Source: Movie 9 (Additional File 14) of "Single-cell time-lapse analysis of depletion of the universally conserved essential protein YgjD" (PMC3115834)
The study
The authors put the essential Escherichia coli gene ygjD under an arabinose-inducible promoter (on with L-arabinose, repressed with glucose), film single cells growing into microcolonies while the YgjD protein runs down, and track cell size, elongation and division.

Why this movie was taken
It shows strain TB84, which carries the inducible ygjD and also lacks relA and spoT, so it cannot make the stress signalling molecule (p)ppGpp. It is to be compared with the same depletion in TB80, which can make (p)ppGpp. Cells were precultured with 0.01% L-arabinose, washed, and placed on an LB agar pad with 0.4% glucose at 37 °C, so ygjD is switched off. Single panel, greyscale transmitted light (looks like phase contrast, not stated); cells are dark and there is no fluorescent marker. 200 frames, one per 2 min, about 6.6 h in all; no clock is printed. Scale bar 5 µm.

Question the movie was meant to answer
How do growth, cell size and division behave over successive generations when ygjD is switched off in cells that cannot make (p)ppGpp?

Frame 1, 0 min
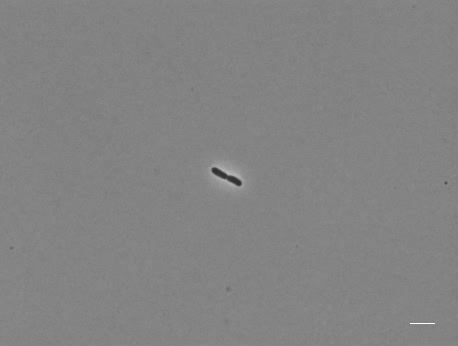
The founder of this microcolony is a single *E. coli* rod finishing a division. A deep constriction at mid-cell separates two near-equal halves, together about 7 µm long, so the FtsZ-directed septal machinery has been building the new poles, though whether the cytoplasms are already sealed off can't be told from transmitted light. In a healthy rod, wall synthesis along the sides drives elongation, and division at mid-cell keeps pace with it, so cell size stays steady from one generation to the next.

The experiment removes YgjD. Glucose represses the arabinose promoter, but the protein already made persists and is mainly diluted by growth, roughly halving at each division, so any effect should be delayed by several generations. Later work identified YgjD (TsaD) as part of the enzyme that makes the t6A modification on tRNAs reading ANN codons, so its loss should compromise translation. Cells normally can answer such trouble with (p)ppGpp, which restrains ribosome production and growth; without RelA and SpoT, TB84 cannot. The test is whether growth and division still change together, or differently, without that signal.

For now the symmetrical constriction and smooth, evenly dark halves suggest that enough YgjD remains for ordinary division. One frame says nothing yet about growth rate.

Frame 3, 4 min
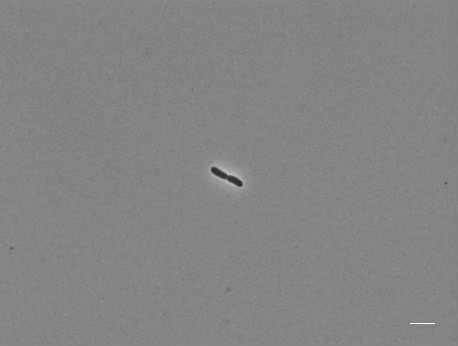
Both halves of the dividing pair keep elongating while the septum between them matures. End to end, the pair lengthens by very roughly 5% over 4 min, with both outer poles moving slightly outward, so wall synthesis and the protein production that feeds it are still running. The gain is close to the measurement limit, too small to give a reliable doubling time or to reveal any lag after transfer to the pad.

The cleft at mid-cell looks slightly sharper, consistent with the septal machinery finishing the new poles and the envelope being split between them. The sisters remain joined end to end and in line, so full separation isn't shown.

Growth and division are therefore still proceeding together. This is expected so early: even with *ygjD* repressed, the pair has had little time on the pad to dilute its inherited YgjD, so missing (p)ppGpp is probably not yet being tested.

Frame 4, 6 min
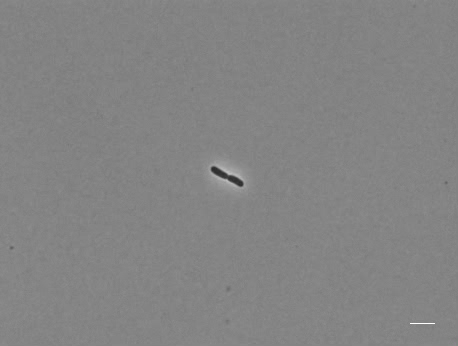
The sister cells are still elongating slowly and have not come apart. The pair gains perhaps another 2–3% in length over these 2 min, a change near the measurement limit but in the same direction as before. Taken together, the frames suggest less than 10% growth in 6 min. Healthy *E. coli* in rich medium at 37 °C often doubles in about 20–25 min, which would give nearer 20%. The shortfall could be measurement error or a brief lag after washing and transfer to glucose; YgjD shortage is an unlikely cause this early, because so little dilution has occurred.

The narrow neck between the halves persists, and they remain in line. The septum has probably formed, and amidases may still be cutting the shared peptidoglycan that holds the new poles together, but neither step is visible here. Width and even darkness are unchanged, so there is still no sign that growth and division are uncoupling.

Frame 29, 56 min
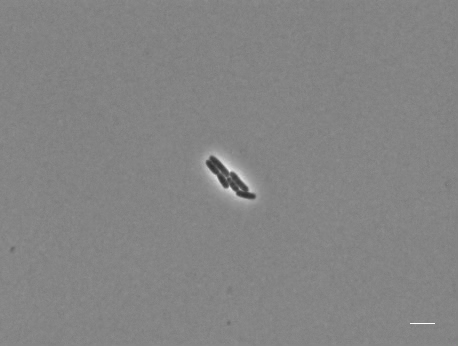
The microcolony is growing and dividing in a regular rhythm, so YgjD dilution has not visibly disturbed the cell cycle. By 14 min the founder sisters have lost their end-to-end alignment, with their new poles slipping past each other, and by 22 min they lie side by side, so their polar link has loosened or broken. One sister divides by about 32–34 min and the other by 38–40 min. By 56 min both daughters of the first sister to divide have divided again, giving six cells, while both daughters of the later sister are still elongating. The head start is therefore passed down the lineage, as expected when each cell divides at about the same size.

Combined cell size has risen roughly threefold in 50 min. Doubling takes about 35 min over the first half hour and nearer 30 min or less after that, so the cells are still speeding up after transfer to the pad. Divisions fall near mid-cell, giving daughters about 3–4 µm long like the founder halves. If repression is tight and the protein stable, each cell now holds about a third of its starting YgjD, apparently still enough. The missing (p)ppGpp has no obvious effect yet.

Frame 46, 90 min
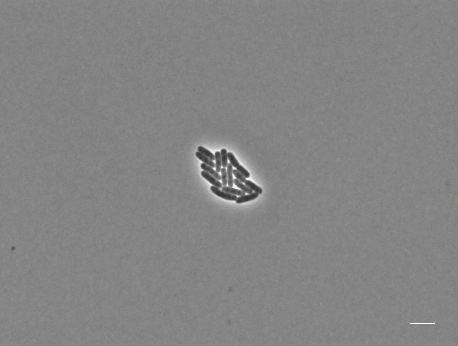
The microcolony is still in balanced growth, with wall elongation and septation keeping pace through another round of division, and growth has now reached full speed. The two long cells of 56 min split by about 64–70 min, a new round starts near 72 min, and the six cells become about sixteen by 90 min. Combined length rises roughly 2.7-fold and colony area threefold, a doubling time of about 21–24 min, faster than the 35 min of the first half hour, so the slow start was probably recovery from washing and transfer. Most cells remain about 3–5 µm long, the longest probably being close to division, with no filaments or unusually small cells.

Growth also reshapes the colony. Elongating cells push end to end against neighbours held by the pad, and from 68 min the central cells swing out of line, folding the file into a compact single layer. The paler inner cells probably reflect crowding of phase halos rather than lost mass.

If YgjD is only diluted, each cell now holds about an eighth of its starting amount, still apparently enough; the missing (p)ppGpp remains largely untested.

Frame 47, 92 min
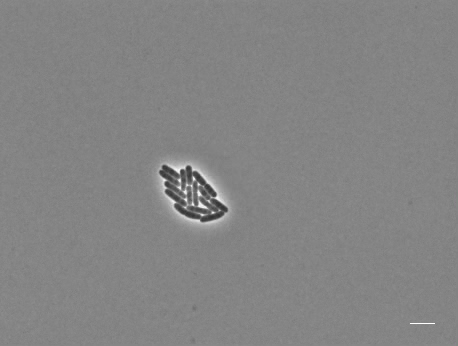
The cells are carrying the next round of division forward without losing pace, so YgjD depletion still shows no effect. Along the colony's upper outer edge, two end-to-end sisters are now split by a clearer cleft, each a little over 3 µm long, as their new poles round up. The curved cell on the opposite edge, near 6 µm, shows a faint mid-cell waist, and one of the inner rods has a paler band at its middle. Both are probably septating, though neither has visibly divided, and the count stays at about sixteen.

Outer cells lengthen by perhaps 5% in 2 min, which fits the earlier doubling time but is near the measurement limit. Constriction at mid-cell in the longest rods, with neighbours still short, shows division still tied to cell size. Neighbours keep their arrangement; the colony's apparent jump is a shift of the whole field, not motility.

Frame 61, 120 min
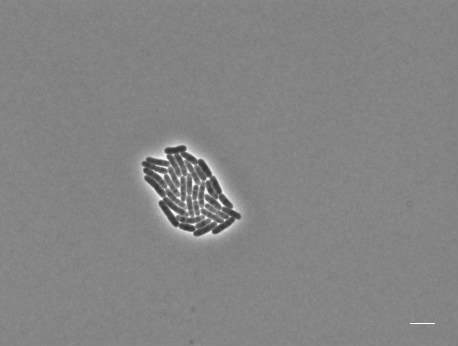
The cells complete another generation with elongation and division still matched, so YgjD depletion has no clear effect yet. The curved rod on the colony's lower edge, suspected of septating at 92 min, has split by 96 min, and its neighbour by 102 min. Cell number rises from about sixteen to roughly 35, and colony area a little more than doubles, giving a doubling time near 22–25 min. One daughter of the curved rod grows from about 3 µm to 6 µm in 24 min, the same pace at single-cell level. Most rods remain 3–5 µm long, with unchanged width and no filaments.

At the upper tip, a daughter separated by about 106 min is pushed outward, then swings crosswise by 110 min, probably because neighbours pressed on its inner pole once its link to its sister gave way.

Pure dilution would leave each cell about 1/16 to 1/20 of its starting YgjD. Translation evidently still supports fast growth, so the consequences of lacking (p)ppGpp remain hidden.

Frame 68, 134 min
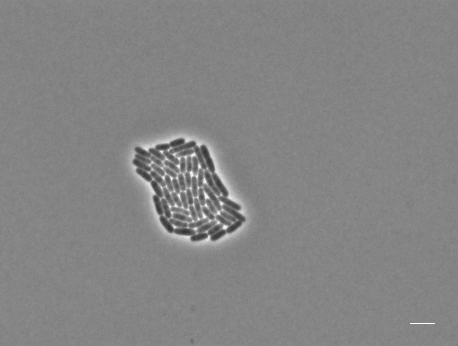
A partly synchronous wave of divisions is passing through the microcolony, while elongation eases slightly. The long rod on the lower left edge and the crosswise cell at the upper tip pinch at mid-cell by about 124 min, and each is two daughters by 128–130 min. Many inner rods split in the same minutes, so the long central files become rows of cells about 3 µm long, and the count rises from about 35 to very roughly 60.

Colony area grows by only about 38%, so average cell length falls. This is expected just after clustered divisions among relatives, and doesn't yet show a smaller division size. The area gain gives a doubling time near 30 min, against about 23 min in the previous interval, and two rods on the upper right edge, which lengthen without visibly dividing, fit roughly the same pace. That is the first sign of slowing, still small.

Pure dilution would leave about 1/25 of the initial YgjD, perhaps just beginning to tell on translation; whether these short daughters regrow normally is the next test.

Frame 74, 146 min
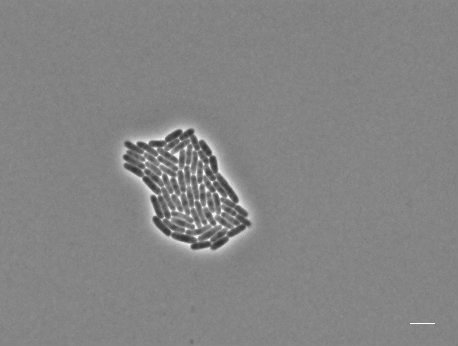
The short daughters from the last division wave are regrowing, so the fall in average length was a phase of the cell cycle rather than a sign of a smaller division size. Two rods along the lower edge lengthen from about 4 to 5.3 µm in 12 min, and the central files again hold mostly 3.5–4.5 µm cells. Colony area rises by about 28%, while only scattered cells divide.

On the upper right edge, one of the two followed rods constricts by 136 min and is two daughters by about 138–140 min, after reaching roughly 5.5 µm. Its neighbour grows on to about 7 µm without visibly dividing. One late division is within normal variation.

The colony's doubling time is now about 34 min, after 23 min up to 120 min and 30 min in the last interval. The step is small but continues in the same direction, so growth is probably beginning to slow. Pure dilution would leave about 1/30 of the starting YgjD, so a mild early limit on translation is plausible, though nothing here reports translation directly.

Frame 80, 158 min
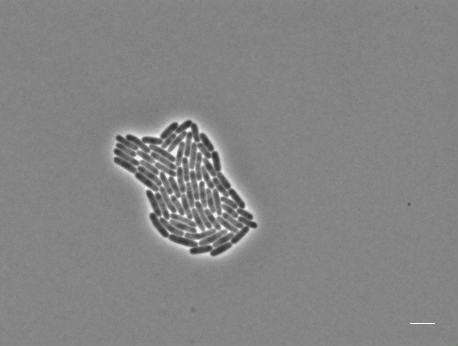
The microcolony is clearly slowing, deepening the trend seen since about 130 min. Rods followed along the lower edge elongate by only about 12–18% in 12 min, the longest going from about 5 to 6 µm without visibly dividing, and colony area rises by about 21%. That is a doubling time near 44 min; the earlier 22–25 min would have given about 40%.

Division continues but is sparse. The 7 µm rod on the upper right edge splits near its middle by 150 min, confirming it was merely late, and both daughters keep elongating. Most other cells are still lengthening from the last wave, with no small cells or filaments, so division hasn't clearly uncoupled from size.

Pure dilution would leave about 1/40 of the initial YgjD, probably beginning to limit translation. Without (p)ppGpp, a stringent response can't explain this slowing. Crowding is a less likely cause, since cells on the free edge slow too.

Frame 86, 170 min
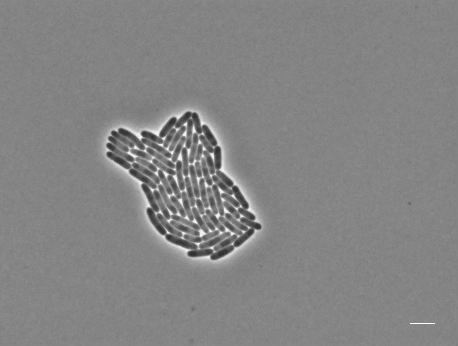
The cells keep slowing, and division appears to slow with elongation. Followed rods along the lower and left edges lengthen by only about 10–17% in 12 min, and the colony's area rises by about 15%. These gains suggest a doubling time near 60 min, so the slowdown is sustained.

Division hasn't stopped: near the lower edge, an inner rod splits into two shorter cells by about 164–166 min, and a few other inner cells also appear to divide. Two outer rods reach about 6–6.5 µm without visibly separating, longer than most earlier dividers but short of the 7 µm late one. If septation had kept its old pace while elongation slowed, small cells should be accumulating, and they are not.

Pure dilution would leave about 1/50 of the initial YgjD. Failing tRNA modification is probably limiting translation, and hence wall growth and division proteins alike. Whether this balance depends on lacking (p)ppGpp needs the TB80 comparison.

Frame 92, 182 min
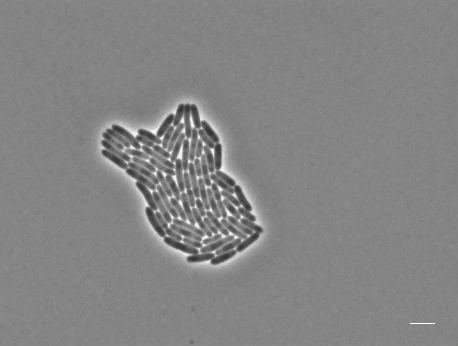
The cells are still losing elongation speed, and division is now confined to scattered inner cells. Followed rods along the lower and left edges lengthen by about 8–12% in 12 min, and colony area grows by about 11–12%. That suggests a doubling time near 75–80 min, so the slowdown is deepening rather than levelling off.

Two long inner rods lying side by side at the base of the left arm split near their middles by about 178 min, so septation still works. The two outer rods near 6–6.5 µm at 170 min reach about 7 µm without visibly separating, matching the 7 µm late divider. Septation may therefore be lagging behind elongation in some cells. That is the opposite of cells dividing ever smaller, but two rods cannot establish it.

Residual growth still reshapes the colony. At the upper tip, an inner rod pushes its pole between two cells that had met there, turning them nearly parallel, and reaches the free edge by 182 min.

Slower growth also slows dilution: pure dilution would leave about 1/55–1/60 of the initial YgjD, probably still constraining translation.

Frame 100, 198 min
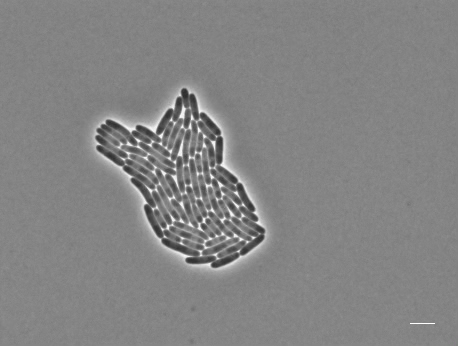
The cells are still slowing, but several can still divide. The two long rods on the left and lower edges gain about 10% in length over 16 min, and the colony's area rises by about 12–13%. That points to a doubling time of roughly 95–130 min, consistent with protein synthesis becoming more limited.

At the upper tip, the inner rod that had just reached the free edge slides out between its neighbours by 184 min. It pinches near its middle around 188–190 min, leaving two similar daughters about 3.5–4 µm long. Deeper in the colony at least three more rods split between about 184 and 194 min, so these late divisions are not peculiar to the free edge. Septation machinery therefore still works and still finds a site near mid-cell. By contrast, the two long outer rods reach about 7.3 and 8.1 µm without visibly separating, which makes delayed division in some cells more plausible.

In wild-type *E. coli*, higher (p)ppGpp goes with shorter cells, and strains without it are longer and often filamentous even when well fed (PMC10746185). These cells are not shrinking as growth slows, as expected if that link is missing. Pure dilution would leave about 1/60–1/65 of the initial YgjD.

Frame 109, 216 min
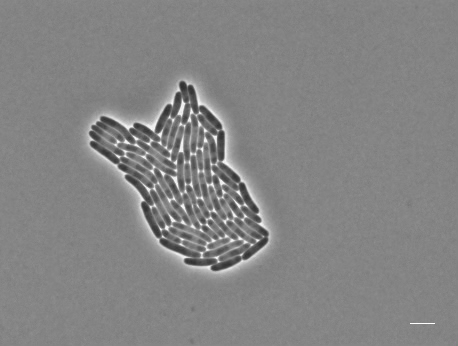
The cells are still elongating, and still decelerating. The two long rods on the left and lower edges gain about 8–9% in length over 18 min, and the colony's area rises by about 10%. That gives a doubling time of about 120–150 min, up from roughly 95–130 min in the last interval, so residual translation supports less and less wall growth.

Division has nearly stopped. No followed rod along the free edge visibly separates, and in the central patch where several rods split before about 194 min no further split can be seen; crowding makes other inner divisions harder to exclude. The two long lower rods now reach almost 8 µm and nearly 9 µm, strengthening the case for delayed septation in some cells. Low levels of division proteins are one possible cause. The sisters born at the upper tip near 190 min both elongate a little, so that division left viable cells.

With no widespread shrinkage, these ppGpp-null cells are still slowing without becoming smaller. Pure dilution would leave about 1/70 of the starting YgjD.

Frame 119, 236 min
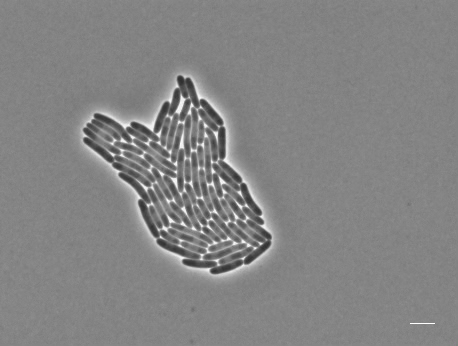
The cells are still elongating, but more slowly again. Rods followed around the free edge gain about 5–9% in length over 20 min, and the colony's area rises by about 9%. That suggests a doubling time of about 165–225 min, with residual translation still supplying some wall synthesis.

No followed edge rod visibly separates. The two long lower rods reach roughly 8.5 and 9.5 µm, so septation is lagging even behind this weak elongation. Both keep normal width and lack a clear waist, pointing to a block before visible constriction, such as too little of a division protein or delayed chromosome segregation; neither can be seen here. Most other cells remain shorter, so filamentation is not general.

Cells at the upper tip spread slightly apart as the files beneath them lengthen. Pure dilution would leave about 1/75 of the initial YgjD. Without (p)ppGpp, growth is failing while cells stay long rather than shrinking.

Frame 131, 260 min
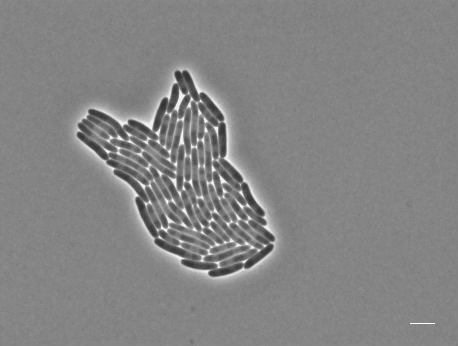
The cells are still elongating, but more weakly, continuing the steady decline. Rods followed around the free edge gain only about 4–7% in length over 24 min, and the colony's area rises by about 8%, suggesting a doubling time of about 220–240 min. The slow push still carries the left arm and upper tip outward by about 1 µm while neighbours keep their places.

No followed rod visibly divides. The two longest lower rods creep to nearly 9 and just over 10 µm without a waist, so their division block persists. No cell visibly lyses or shrinks, suggesting arrest with an intact envelope.

With so little growth, dilution has nearly stalled, leaving about 1/80 of the initial YgjD. Growth may keep falling because previously modified tRNAs, and proteins made with them, run down after the enzyme does; that is a guess. Lacking (p)ppGpp clearly has not let these cells escape growth failure.

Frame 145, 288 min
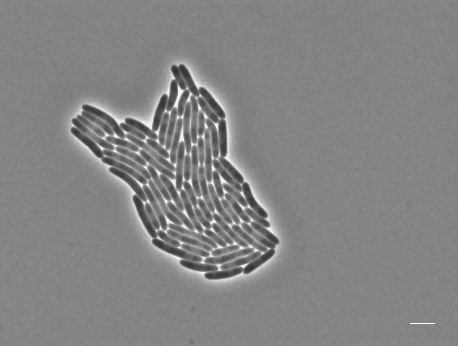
The cells are still elongating very slowly, and more slowly than in the last interval, so growth is still fading rather than holding level or stopping. Rods around the free edge gain roughly 2–8% in length over 28 min, and the colony's area rises by about 7%, suggesting a doubling time of about 290–360 min, up from about 220–240 min.

Inner cells must share this growth: the left arm and upper tip each advance a little over 1 µm, more than their own outer rods lengthen, so the files behind are pushing them. Similar slow growth inside and at the edge fits YgjD depletion inherited by every cell better than local nutrient limitation.

The two longest lower rods reach about 9.5 and 10.7 µm without a waist, and no followed rod divides. Normal width suggests that the remaining translation still supports ordered side-wall synthesis, while division stays blocked before visible constriction. Without (p)ppGpp, near-arrest still brings no general shrinkage.

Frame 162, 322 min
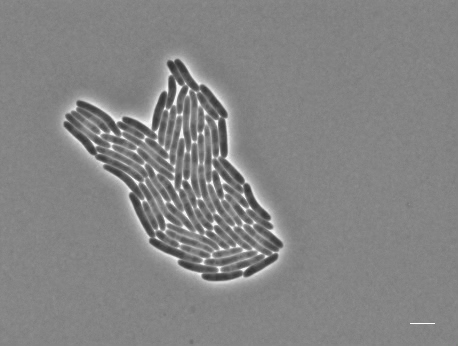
The cells keep up weak residual growth, still easing compared with 288 min. Rods around the free edge gain roughly 3–9% in length over 34 min and colony area rises by about 6%, suggesting a doubling time of about 390–420 min. The steady push carries the left arm out by about 1.5 µm and the upper tip by a little less, while the opposite lower corner moves nearly 1 µm the other way, so cells throughout the colony still contribute.

No followed rod visibly divides. The two long lower rods reach about 10 and 11.3 µm without a waist, and two others along the left arm are also near 10 µm, so the delayed septation is less exceptional than the focus on two rods implied. Undermodified tRNAs probably still support slow translation, enough for side-wall growth but perhaps not for division. Without (p)ppGpp, the failing cells lengthen slowly instead of shrinking; pure dilution would leave about 1/90 of the initial YgjD.

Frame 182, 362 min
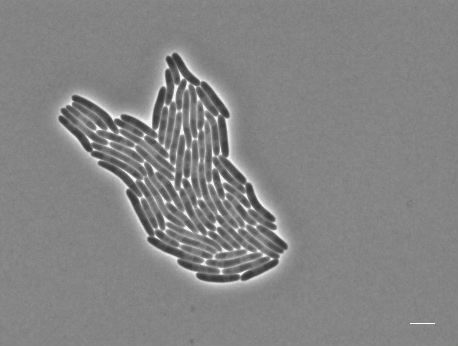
The cells continue to elongate weakly, a little more slowly than at 322 min. Rods followed around the free edge gain roughly 3–9% in length over 40 min and the colony's area rises by about 6%, suggesting a doubling time of about 400–460 min. Some translation and wall synthesis must therefore persist.

The left arm and upper tip each advance about 1–1.5 µm, and the lower right corner about 1 µm the opposite way. At the tip, an edge rod slides outward alongside the leading pair, whose longer member bends more as the files below push on it.

No followed rod visibly divides, and the two longest on the lower flank now measure about 11 and 12 µm without a waist. With side walls still extending and no obvious lysis or shrinkage, the failure looks like near-arrest with septation blocked early. Pure dilution would leave about 1/95–1/100 of the initial YgjD, so most of its loss occurred before this long slow phase.

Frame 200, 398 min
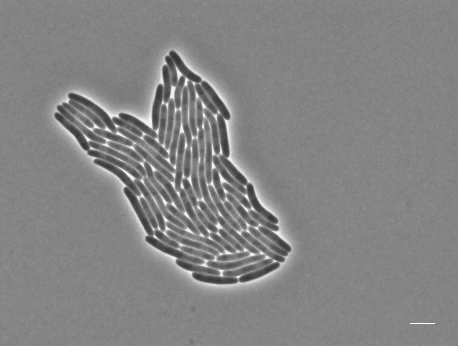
The cells end the movie in near-arrest, still elongating a little. Rods around the free edge gain roughly 3–7% over 36 min and the colony's area rises by about 4%, suggesting a doubling time near 600 min, slower than at 362 min. The left arm, upper tip and lower right corner each still move outward by 0.7–0.9 µm, so some translation and wall synthesis persist.

No followed edge rod visibly divides, and the two longest flank rods reach about 11 and 12.7 µm without a waist. Nothing visibly lyses.

Overall, growth stayed fast for about 120 min, then faded steadily as inherited YgjD was diluted (now about 1/100 if only diluted), and division nearly stopped after about 195 min while slow elongation continued. Cells ended longer, not shorter. The published study reports that YgjD-depleted cells able to make (p)ppGpp become smaller, and that this shrinkage is absent without (p)ppGpp. Together, these suggest that (p)ppGpp helps tie division size to slowing growth, but isn't needed for the growth failure itself.

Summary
*E. coli* cells inherit a fixed stock of YgjD once glucose represses *ygjD*, and growth dilutes it. Later work places the protein (TsaD) in tRNA t6A modification (PMC4330362), so its loss should impair translation and whatever depends on it, including wall growth and division. After a slow start (doubling in about 35 min), the founder pair grew into about sixteen cells by 90 min and about 35 by 120 min, doubling every 21–24 min, with most cells 3–5 µm long. A clustered division wave at about 124–134 min shortened cells only briefly. Growth then faded steadily: doubling time was about 30 min by 134 min, 44 by 158, 77 by 182, 125 by 216, 290 by 288 and 600 at the end. Pure dilution would leave about 1/25–1/40 of the starting YgjD when the slowing set in. The last clear divisions, one at the tip and several inside, came at about 184–194 min. Cells kept elongating weakly to 398 min, when many edge rods measured 8–13 µm, with no obvious lysis.

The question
The movie answers partly. Frames up to about 120 min show several generations of normal growth and division; those from 134 to 198 min show both slowing; those from 216 to 398 min show weak elongation with no followed edge rod dividing. Cells therefore ended longer (compare 92, 170 and 398 min), and (p)ppGpp is not required for the growth failure. In the study's companion movie of depleted TB80, which can make (p)ppGpp, cells go on dividing as growth slows and shrink to stubby rods about 2 µm long by 298 min. The contrast suggests that (p)ppGpp links YgjD loss to smaller size. A caution is that *E. coli* without (p)ppGpp is longer and often filamentous even when well fed (PMC10746185), and this movie has one microcolony, no undepleted TB84, no YgjD measurement, and inner divisions that are hard to exclude.

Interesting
1. Elongation outlasts division. Edge rods lengthen for about 200 min without a visible waist, so septation may fail before constriction, through scarce division proteins or delayed chromosome segregation. I'm fairly sure of the delay, unsure of its cause. FtsZ and nucleoid labels, then extra FtsZ, could separate these.

2. Growth tails off rather than stopping. Colony area roughly doubles between 170 and 398 min, and no followed lineage escapes. Colony size alone is an unlikely cause: in the companion movie of wild-type MG1655 on the same medium, the colony keeps doubling in about 20 min until it is larger than this one ever gets. The TB80 colony slowed at about the same time or a little earlier, but was still doubling every 110–160 min between 200 and 298 min, when TB84 had gone from about 120 to over 300 min. (p)ppGpp may therefore help starved translation sustain growth, but that is one colony of each strain. Measuring YgjD and t6A over time, and restoring arabinose late, would test supply and reversibility.

3. Several edge rods, straight or mildly curved earlier, are bent by 398 min. Pushing by neighbours is likely; whether the wall grows into that curve is uncertain. Freeing single cells would show whether they spring straight.

